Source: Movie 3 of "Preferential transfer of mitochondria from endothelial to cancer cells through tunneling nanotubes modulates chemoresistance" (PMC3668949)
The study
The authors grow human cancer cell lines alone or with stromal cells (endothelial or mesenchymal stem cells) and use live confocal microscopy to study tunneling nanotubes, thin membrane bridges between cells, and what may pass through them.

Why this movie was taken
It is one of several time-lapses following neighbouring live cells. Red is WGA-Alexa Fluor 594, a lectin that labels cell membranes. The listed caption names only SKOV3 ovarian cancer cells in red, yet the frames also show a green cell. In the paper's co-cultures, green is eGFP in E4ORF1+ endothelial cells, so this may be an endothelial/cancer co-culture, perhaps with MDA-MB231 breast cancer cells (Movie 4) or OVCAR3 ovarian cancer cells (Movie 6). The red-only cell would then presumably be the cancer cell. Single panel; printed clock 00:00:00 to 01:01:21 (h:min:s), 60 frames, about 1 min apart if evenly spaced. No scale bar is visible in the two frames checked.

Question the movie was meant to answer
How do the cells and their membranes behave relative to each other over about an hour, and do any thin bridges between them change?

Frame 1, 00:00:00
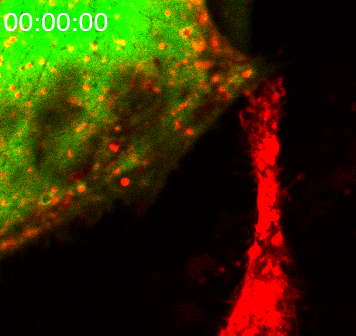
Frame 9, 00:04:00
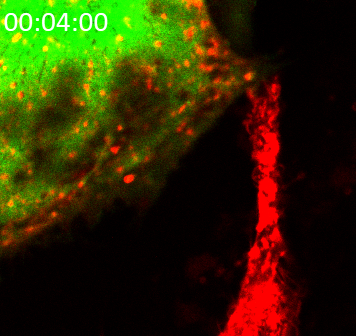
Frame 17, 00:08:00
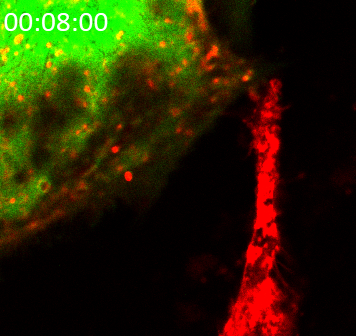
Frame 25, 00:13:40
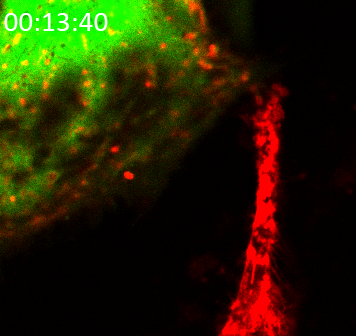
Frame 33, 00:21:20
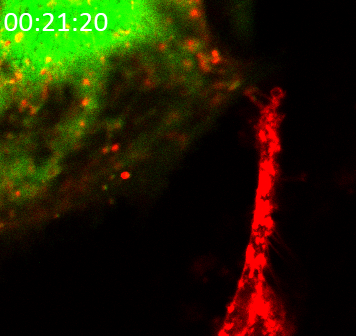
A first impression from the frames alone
An eGFP-containing contact is stretched into a long-lived WGA thread that no longer shows cytoplasmic eGFP. Early processes at the contact carry eGFP, and two faint eGFP-bearing strands span it until about 28:00. The straight thread from 37:20 shows only WGA, and it stays traceable, very faintly, to the end. If this is one structure, stretching may have squeezed out its cytoplasm. The tether would then change from a cytoplasmic process to an almost empty membrane tube or retraction fibre, which would limit transfer even though the cells stay joined. The order of events is seen. Continuity of the structure and exclusion of cytoplasm are inferred, because the eGFP cell also dims overall and could hide a trace.

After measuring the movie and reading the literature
Thread between separating cells shows little GFP
In one pair of separating cells, the membrane thread left between them has little or no measurable green cell content although two earlier strands had some, but we could not test whether that thread is one of those strands or why it lacks green.

The decisive tests could not be run: marking each cell's membrane separately, z-stacks, and photoactivation across the thread. The one continuity test available, following a strand into the thread, failed at frames 40-42. What follows is one thread in one cell pair.

Seen: as a green endothelial cell and a red-only, presumably cancer, cell part, two strands with WGA and eGFP span the gap at 21:20-28:00. The lower one's green/red ridge ratio is positive in 6 of 6 frames, 0.06-0.16 (hand-reduced; two frames have green off the ridge). A straight WGA thread is clear from 36:00. Over 13 frames its ratio is 0.002 +/- 0.003. Against a strict zero, 4 of 13 frames have a small green ridge, and the thread lies on a halo edge. Counting all green there gives an upper limit of about 0.024, so the drop is about 7-fold or more with background correction but perhaps only 2.5-fold without. Clipping and bleed-through do not explain it. Fading is similar in both colours in the eGFP cell, but in S6 green fades more than cancer-cell red, allowing up to about 1.4-fold.

Also seen: a faint green line beside the thread beats simulated noise in 5 of 5 tested frames among 43-48, one marginally, and not in frames 41, 42, 50, 52 or 54. So eGFP did not leave the link region at 28:00, as first stated. The thread's WGA brightens 2.5-fold between frames 43 and 45, suggesting a link that tightened or came into focus.

Untested: whether the thread is the lower strand, whose membrane it is, and why it lacks eGFP. Emptying by stretching is possible: green ends at a bead on the endothelial side, and thinning lowers a volume signal faster than a surface signal (inference). A separate, thin or cancer-derived link fits at least as well.

Other movies do not repeat it (0 of 2 usable). S5 threads keep weak eGFP in 11 of 11 line measurements, although one halves its ratio; S7 strands keep patches and dots.

The nearest paper is the source itself. It reports threads persisting after adhesion and separation and GFP-positive TnTs, not GFP loss in the passages read. Drawing out nanotubes by separation is known, as are sub-resolution nanotubes in MDA-MB-231 cells. Figs 4-6 and most supplement pages were not opened. File order suggests this is Movie 4, with MDA cells.

Verdict: a real, eGFP-poor thread; an ordinary case of known formation, cause undecided.

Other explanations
1. One strand thinned or emptied by stretching (first reader), about 0.25. For: lower ratio after than before (0.06-0.16 to 0.002, upper limit 0.024); green drops from 11-17 to about 1 or less just beyond the endothelial bead in frame 44; one S5 thread halves its ratio. Thinning alone lowers a volume signal against a surface signal (inference), so active squeezing is not needed. Against: the strand cannot be followed through frames 40-42; red brightens at 44-45; S5 threads keep eGFP.
2. eGFP present but hidden by fading, focus or the halo slope, about 0.2. For: 4 of 13 frames have a small positive green ridge; raw upper limit 0.024; fading could give about 1.4-fold; single plane. Against: near-linear green scale; a faint green line is still found beside the thread; in frames 49-52 even uncorrected green is only 0.009-0.010 of red.
3. Encoding artefact, under 0.05: photon-like noise.

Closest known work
Nearest: PMC3668949 (source; passages and figures opened): same threads drawn out on separation, and GFP-positive TnTs. What is left as new is only one thread with low eGFP relative to WGA, cause unknown. PMC6627088 (passages opened): cells in contact draw out nanotubes as they move apart; no cytoplasm-loss measurement seen. PMC5591308 (passages opened): MDA-MB-231 nanotubes are thinner than the resolution limit, consistent with weak cytosolic signal; Ca2+ signals tested along them. PMC5953990 (passages opened): WGA itself induces endothelial nanotubes, a caution for this label. PMC13237313, PMC6341166: search results only, not opened.

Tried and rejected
Black-level clipping: rejected by noise linearity. Bleed-through of red into green: rejected. Dimming as the whole cause: not favoured, but S6 leaves room for about 1.4-fold uneven fading. Tracking through frames 40-42: failed, so the key identity test came out undecided. S5 frames 9-11: unstable ratios, 3 of 5 negative, not used. First script failed on an import and was rerun. S6 thread was not scored for green.

